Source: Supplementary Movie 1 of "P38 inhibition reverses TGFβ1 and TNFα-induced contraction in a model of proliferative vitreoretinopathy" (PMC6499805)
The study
The authors culture retinal pigment epithelial (RPE) cells from adult human donor eyes, detach and replate them, and test what the cytokines TGFβ1 and TNFα, alone or together, do to their shape and behaviour. The work is meant to model proliferative vitreoretinopathy, an eye disease in which RPE cells contribute to membranes on the retina.

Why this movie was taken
It is the untreated control for a set of time-lapses with either or both cytokines. Cells were seeded at 100,000 per well on an uncoated 24-well plate, left overnight, then given fresh basal medium with 3% serum and no added cytokine. Single panel, phase contrast, no fluorescent marker; grey levels reflect optical phase, not a labelled protein. One frame every 30 min at 37 °C and 5% CO2. The total length is unsure: the text says 72 h, the movie description 96 h; the file has 150 frames. No clock is visible in the first or last frame. Scale bar 300 µm, shown in the first frame.

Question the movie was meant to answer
How do replated adult human RPE cells behave over several days without added cytokine, in number, shape, movement and arrangement?

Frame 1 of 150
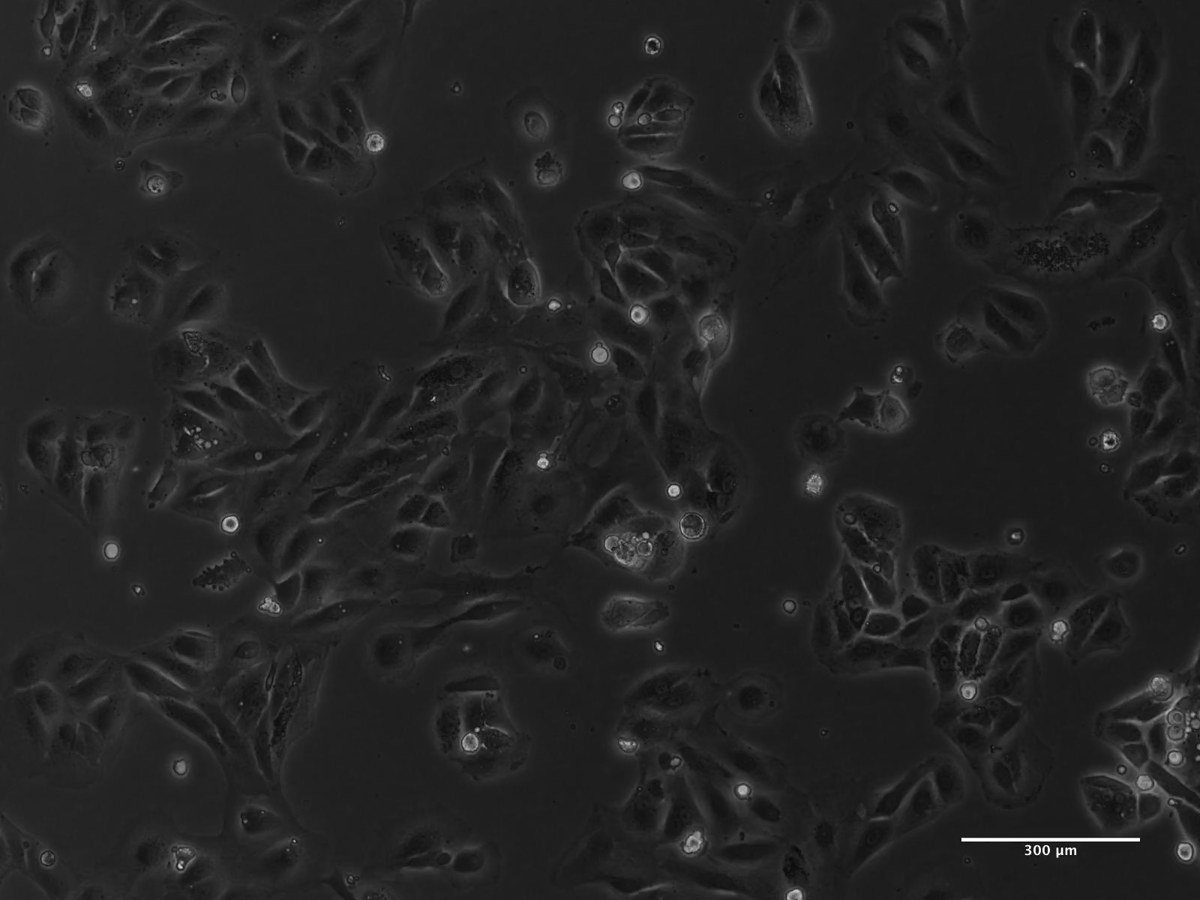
Adult human RPE normally forms a non-dividing monolayer of polygonal cells behind the photoreceptors, joined by tight and adherens junctions, sealing the outer blood-retinal barrier and engulfing shed outer segments. Detaching the cells cuts those contacts and frees them to spread, crawl and perhaps re-enter the cell cycle, much as displaced RPE cells are thought to do in proliferative vitreoretinopathy. This control asks what replating and 3% serum do on their own, before TGFβ1 or TNFα is considered.

After a night on bare plastic, most cells have attached and flattened, and they have settled as islands with wide cell-free gaps. Inside the enlarged island, compact polygonal cells meet along bright, continuous borders, suggesting that cell-cell adhesion has been kept or rebuilt, though phase contrast cannot show junction proteins. Its outer cells push thin, broad lamellae onto free plastic, as cells with a free edge do. Shape is already mixed: in the large central group, many cells are elongated and lie roughly parallel. A few cells are packed with granules or vacuoles, possibly pigment or ingested debris. The scattered round, refractile cells could be dividing, dying or poorly attached; one frame cannot separate these.

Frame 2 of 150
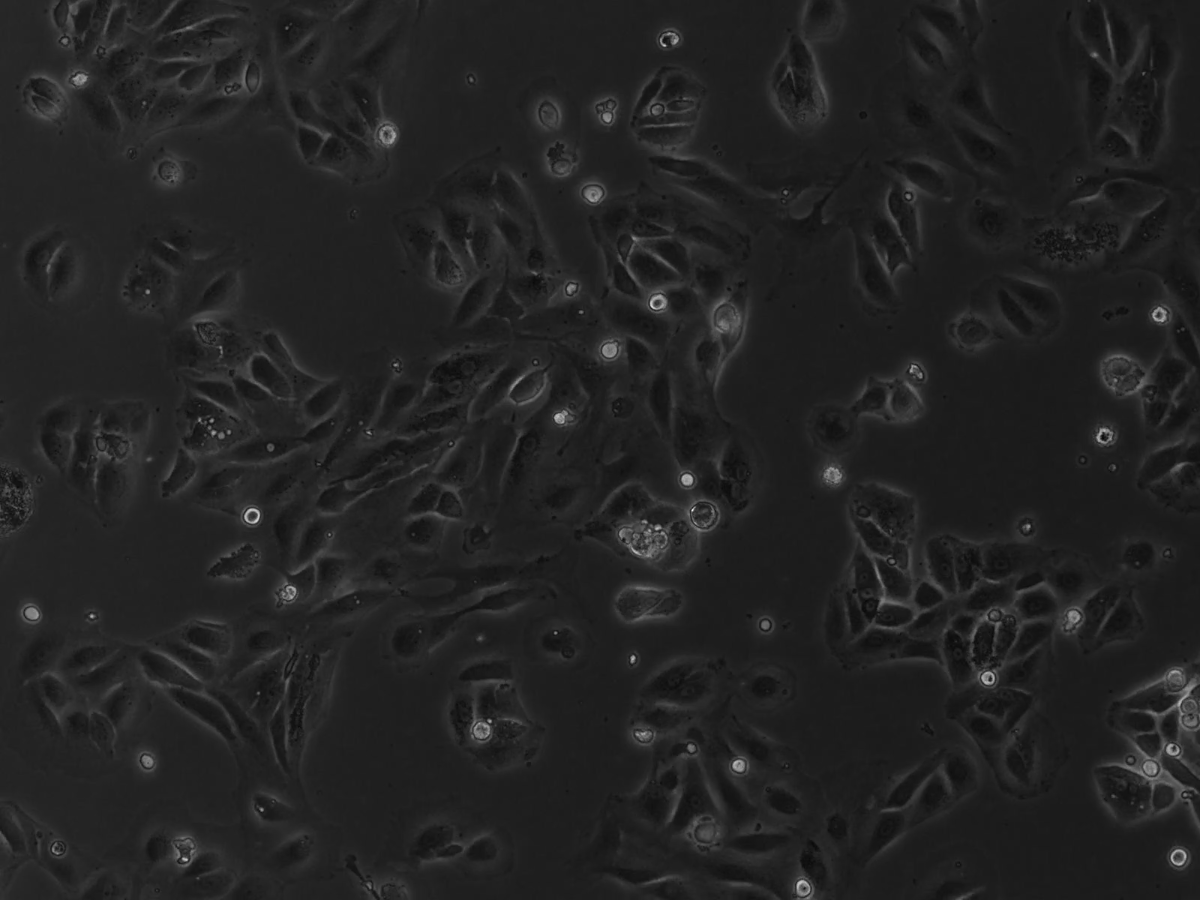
Over this first half hour, the islands keep their neighbours and outlines once the whole-field shift is discounted, so attachment is stable while individual cells remodel. At the edge of a gap, one cell's thin lamella now has a sharp concave margin drawn out into a long, narrow process. This is probably actomyosin pulling the sheet inward while adhesions hold its tips, though the process could also be new growth.

Inside the large central group, one flat cell has become a thicker, bright-edged spindle, meaning it has partly let go of the plastic. That could be the start of mitotic rounding, a retraction before moving, or early damage; no division is visible yet.

The round cells begin to separate into types. Several stay fixed on the islands, while one beside a spindle cell has shifted roughly 90 µm, if it is the same cell. That is fast for crawling RPE, so it was probably loosely attached and carried by the medium.

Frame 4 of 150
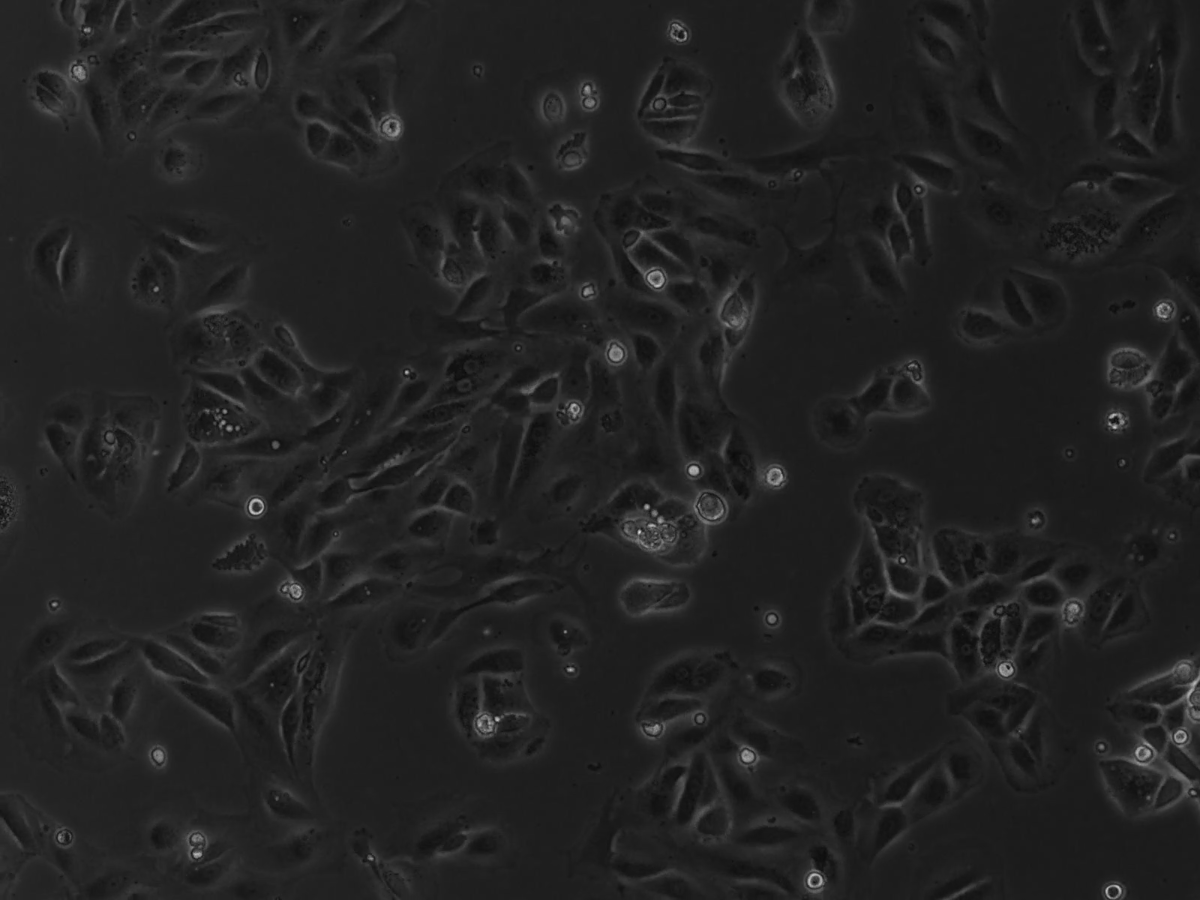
At least one RPE cell has probably divided during this hour, so some replated adult cells seem able to re-enter the cycle in 3% serum without added cytokine. The thickened spindle cell in the large central group had given way half an hour later to separate dark bodies, and two compact cells now lie side by side there, sharing a bright border. That sequence favours mitotic rounding over retraction or damage, though cleavage itself fell between frames and a rearrangement of neighbours remains possible.

Elsewhere attachment is still being adjusted. The gap-edge cell with the concave margin has become flatter and fainter, so it seems to be spreading thinly rather than contracting steadily. The loose round cell above the central group has reached an island edge and become lobed, which could mean attachment or the blebbing of a dying cell. Other round cells shift in different directions, so a single uniform flow does not explain them. The islands otherwise keep their arrangement.

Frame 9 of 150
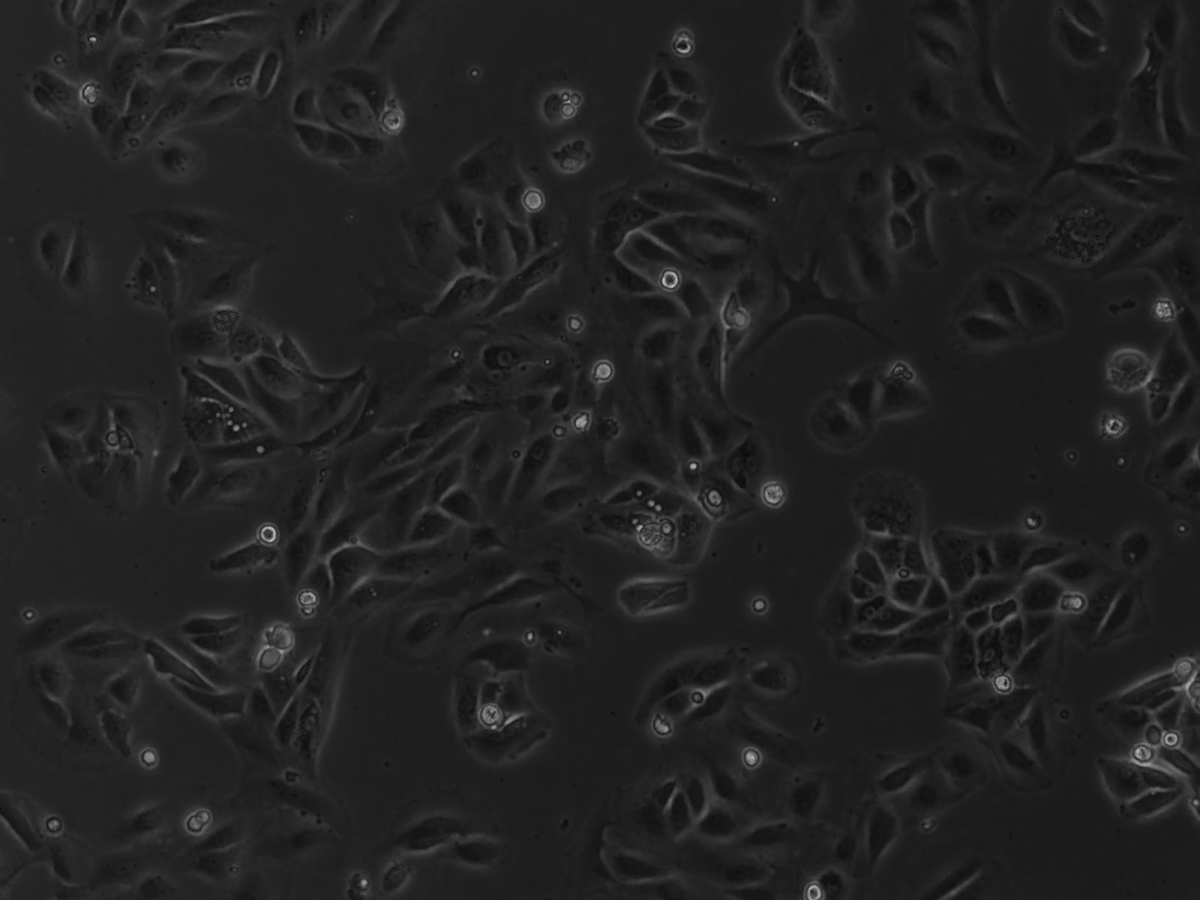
Some replated RPE cells are cycling without added cytokine, and this interval gives much clearer evidence than the earlier probable division. Beside the tall fan-shaped cells below the central group, a cell draws in its edges and then, within half an hour, rounds into a large refractile sphere. Half an hour later, two similar round bodies sit pressed together in its place. Rounding followed by a matched pair fits mitosis and cytokinesis, although the daughters have not yet respread.

The gap-edge cell spreads thinly only for a short time. Within the first hour it gathers into a dark, star-shaped body with long tapering arms, and it keeps that form to the end, probably because actomyosin pulls the sheet in while adhesions hold the tips. Damage is less likely, since it stays attached without blebbing.

Spindle cells in the central group slide and reorient against one another, while the compact right-hand island largely keeps its polygonal neighbours. Loosely packed, elongated cells therefore seem freer to exchange positions than those with tight, continuous borders.

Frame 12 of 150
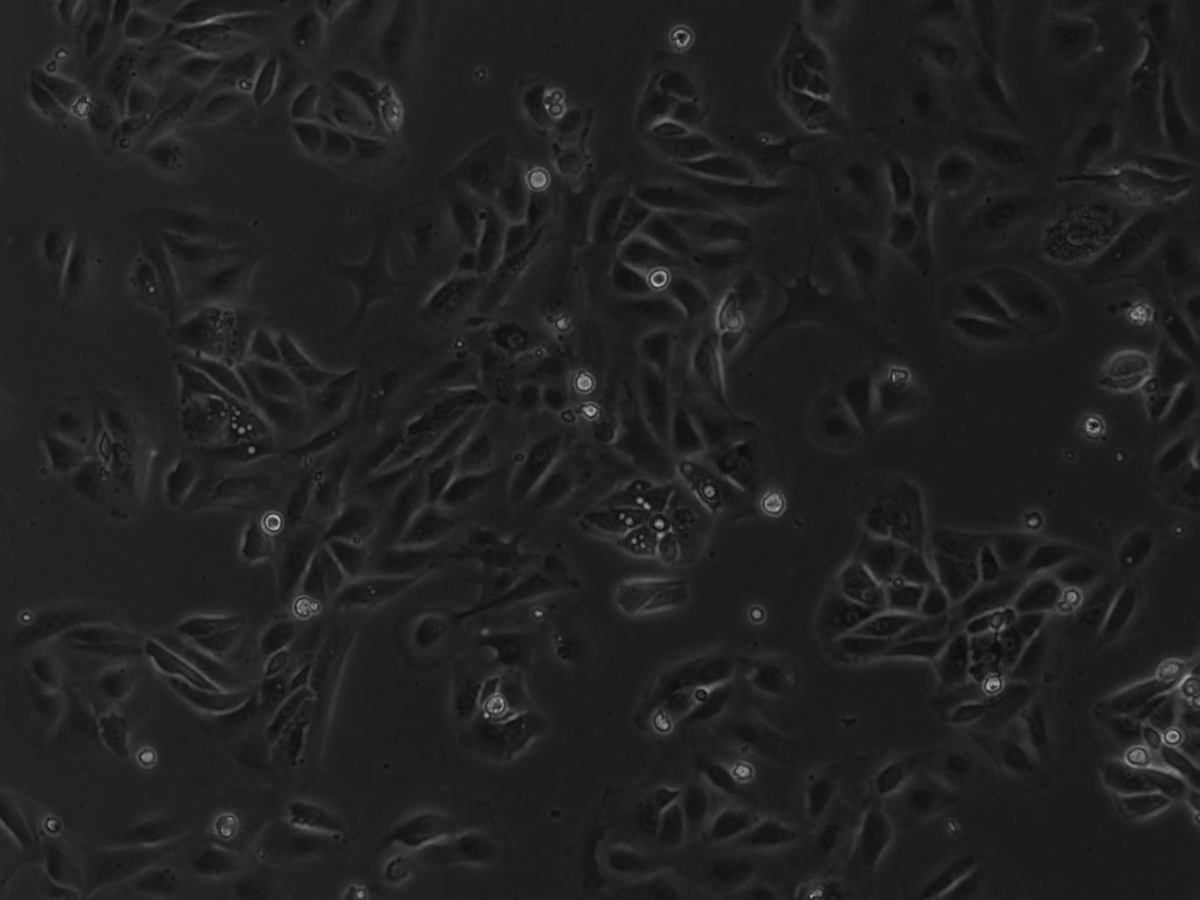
A second RPE cell divides in the open, and the first pair has respread. Above the central group, an isolated oval cell, flat with a visible nucleus, rounds into a large sphere; half an hour later two flat cells lie in its place, on either side of a few small refractile beads that were there before. One cell before and two attached cells after fits mitosis rather than late attachment.

Below the central group, the earlier rounded pair loses its refractile edges over about an hour, and compact, flattened cells with bright shared borders occupy the site. Daughters can therefore re-adhere quickly and stay beside each other.

Cells at free edges continue to reshape. A thin cell on the left margin of the central group gathers into a dark star with concave sides, while the earlier star-shaped cell becomes fainter and broader by the end. Such lamellae seem to alternate between spreading and contraction, probably as actin protrusion and actomyosin pulling trade dominance. A cell at upper right has thickened into a bright-edged spindle, which could precede either mitosis or migration.

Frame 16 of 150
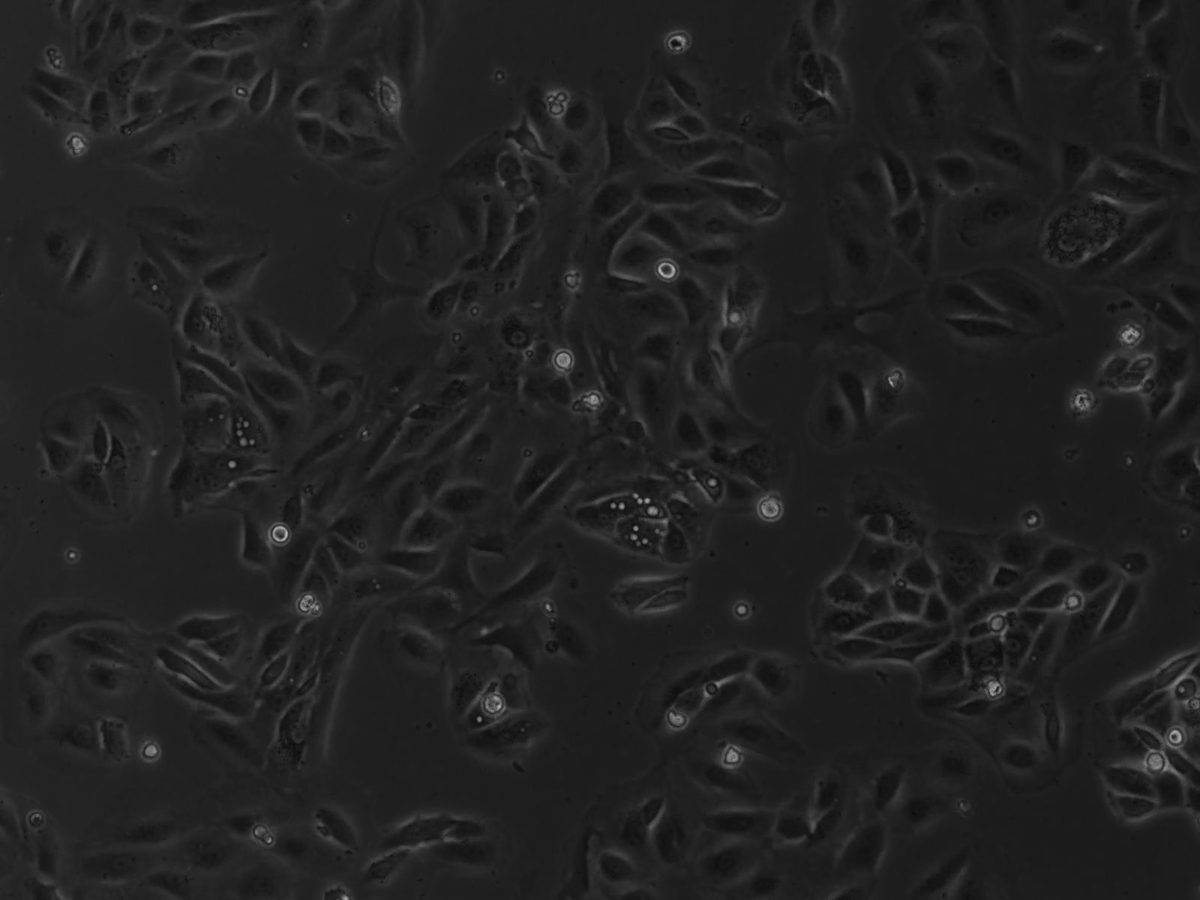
Division continues without added cytokine. Near the right edge, one cell of a lens-shaped pair rounds up, breaks into lobes half an hour later, and then gives way to compact bodies with bright borders, one more than before; mitosis with daughters still respreading fits best. At upper left, two bright, adjoining bodies appear for about an hour and then flatten, probably another division.

Rounding has a second meaning too. At the top of the central group, a sphere that had stayed round for hours flattens within half an hour into a bright-edged, spiky spindle, so it was a living, loosely attached cell. Two outlined cells lie beside it at the end; they may be new daughters or neighbours pulling in. Other spheres stay round for the whole two hours, longer than the roughly one hour usual for human mitosis, so they are probably unattached or dying.

The thick spindle at upper right flattens without visible rounding, favouring reversible contraction. The left star-shaped cell broadens late, while the other star extends an arm into the gap, as a crawling cell would. Below the central group, spiky cells leave a concave margin, probably held by actomyosin tension. The compact right-hand island stays cohesive.

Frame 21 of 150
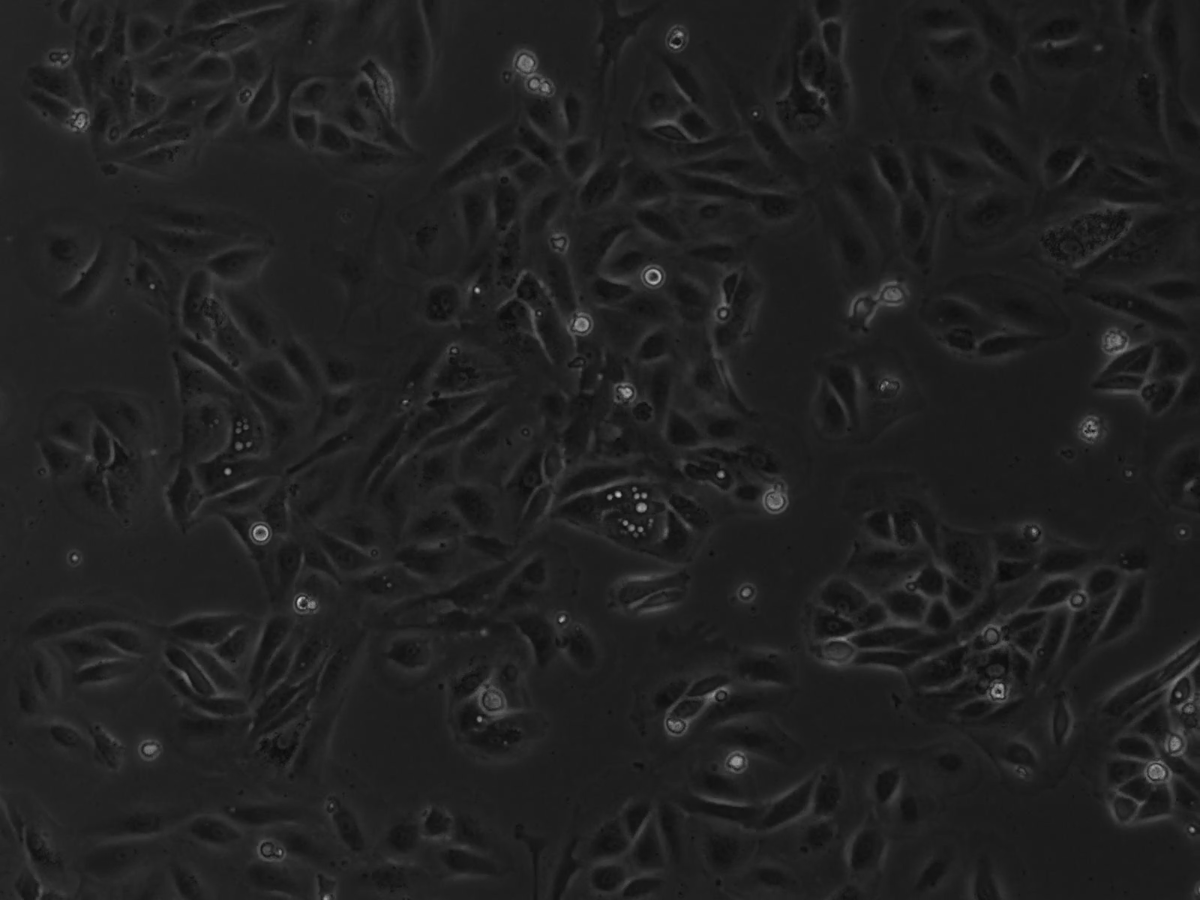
RPE cells in small groups and cells alone in the gap both divide without cytokine. The lobed body near the right edge has resolved into compact, flat cells sharing bright borders, as completed mitosis would leave them. In a nearby lens-shaped group, a dark cell at the edge turns within half an hour into two bright lobes joined by a narrow waist, and half an hour later two small dark cells lie side by side. That is cytokinesis caught directly, inside a group that keeps its outline. At the top, another pair of bright bodies appears and flattens.

The star-shaped cell crawling into the gap thins until only its nuclear region stands out. In the last half hour, two bright, lobed bodies joined by a narrow neck replace it. Late cytokinesis fits best, though respreading must still separate it from collapse.

The granule-packed cell at upper right changes from oval to elongated alongside its neighbours, so it is probably alive and motile. Below the central group, spindle cells stretch into an aligned band, partly closing the concave margin. The islands' thin margins keep advancing, so bare plastic shrinks. The compact island stays cohesive, although one cell at its left margin thickens.

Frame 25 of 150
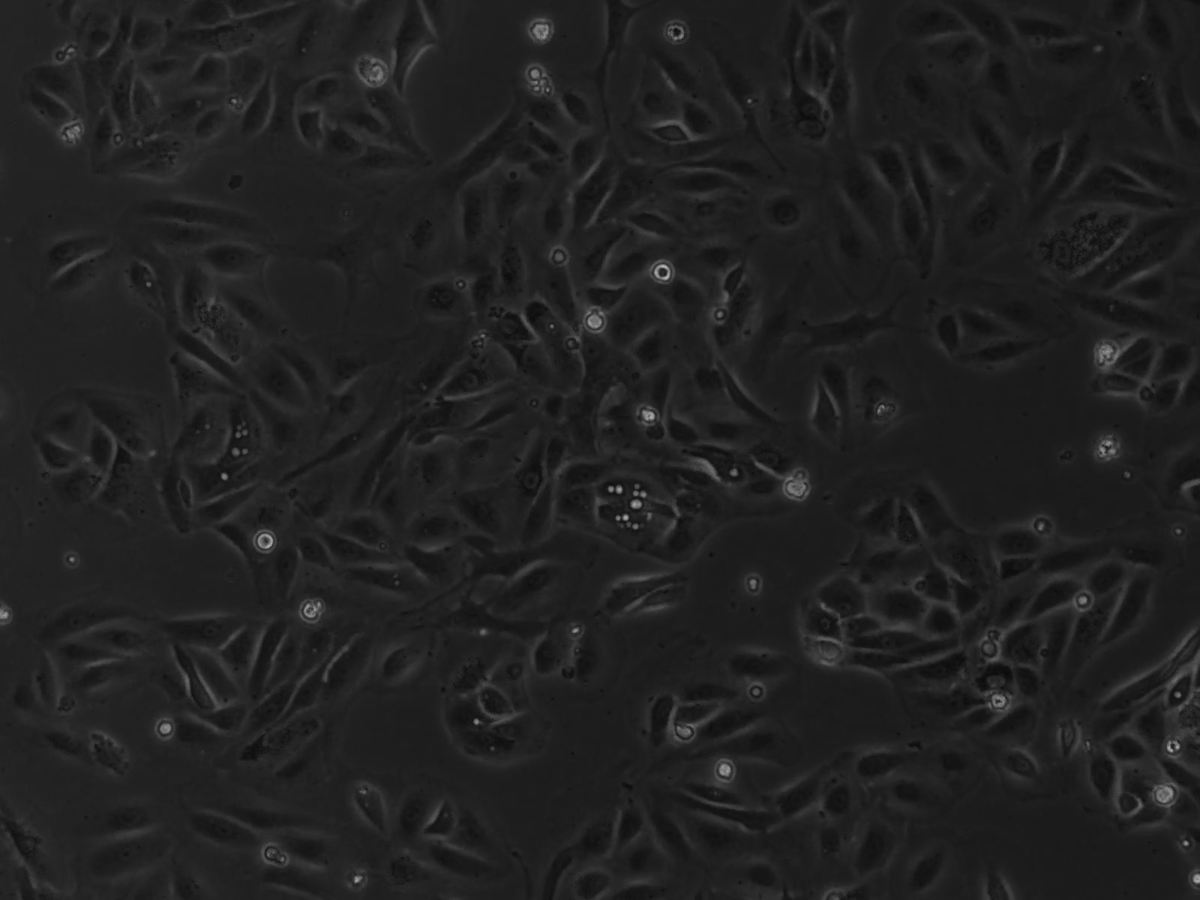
The two lobed bodies in the gap prove to be daughters of the star-shaped cell. Half an hour later they are two thin, flat, dark cells meeting at one bright border; within the next hour the border opens, and by the end one is long and spiky while the other is a fainter, spread cell to its left. One crawling cell has become two attached cells, so death and mere detachment are excluded. A poorly contacted, migrating cell can therefore stop, round, divide and resume an exploratory shape within about two hours.

At upper left, a bright-edged spindle cell gathers into a large, granular sphere late in the interval. This could be mitotic entry or loss of attachment; no pair has formed yet. The sphere at the tip of the central group keeps its bleb for two hours while shifting outward, favouring a dying or loosely held cell over mitosis. Nearby elongated cells thicken along one edge, probably contracting or sliding. The vacuole-filled cell and compact island stay stable, so remodelling remains mostly local.

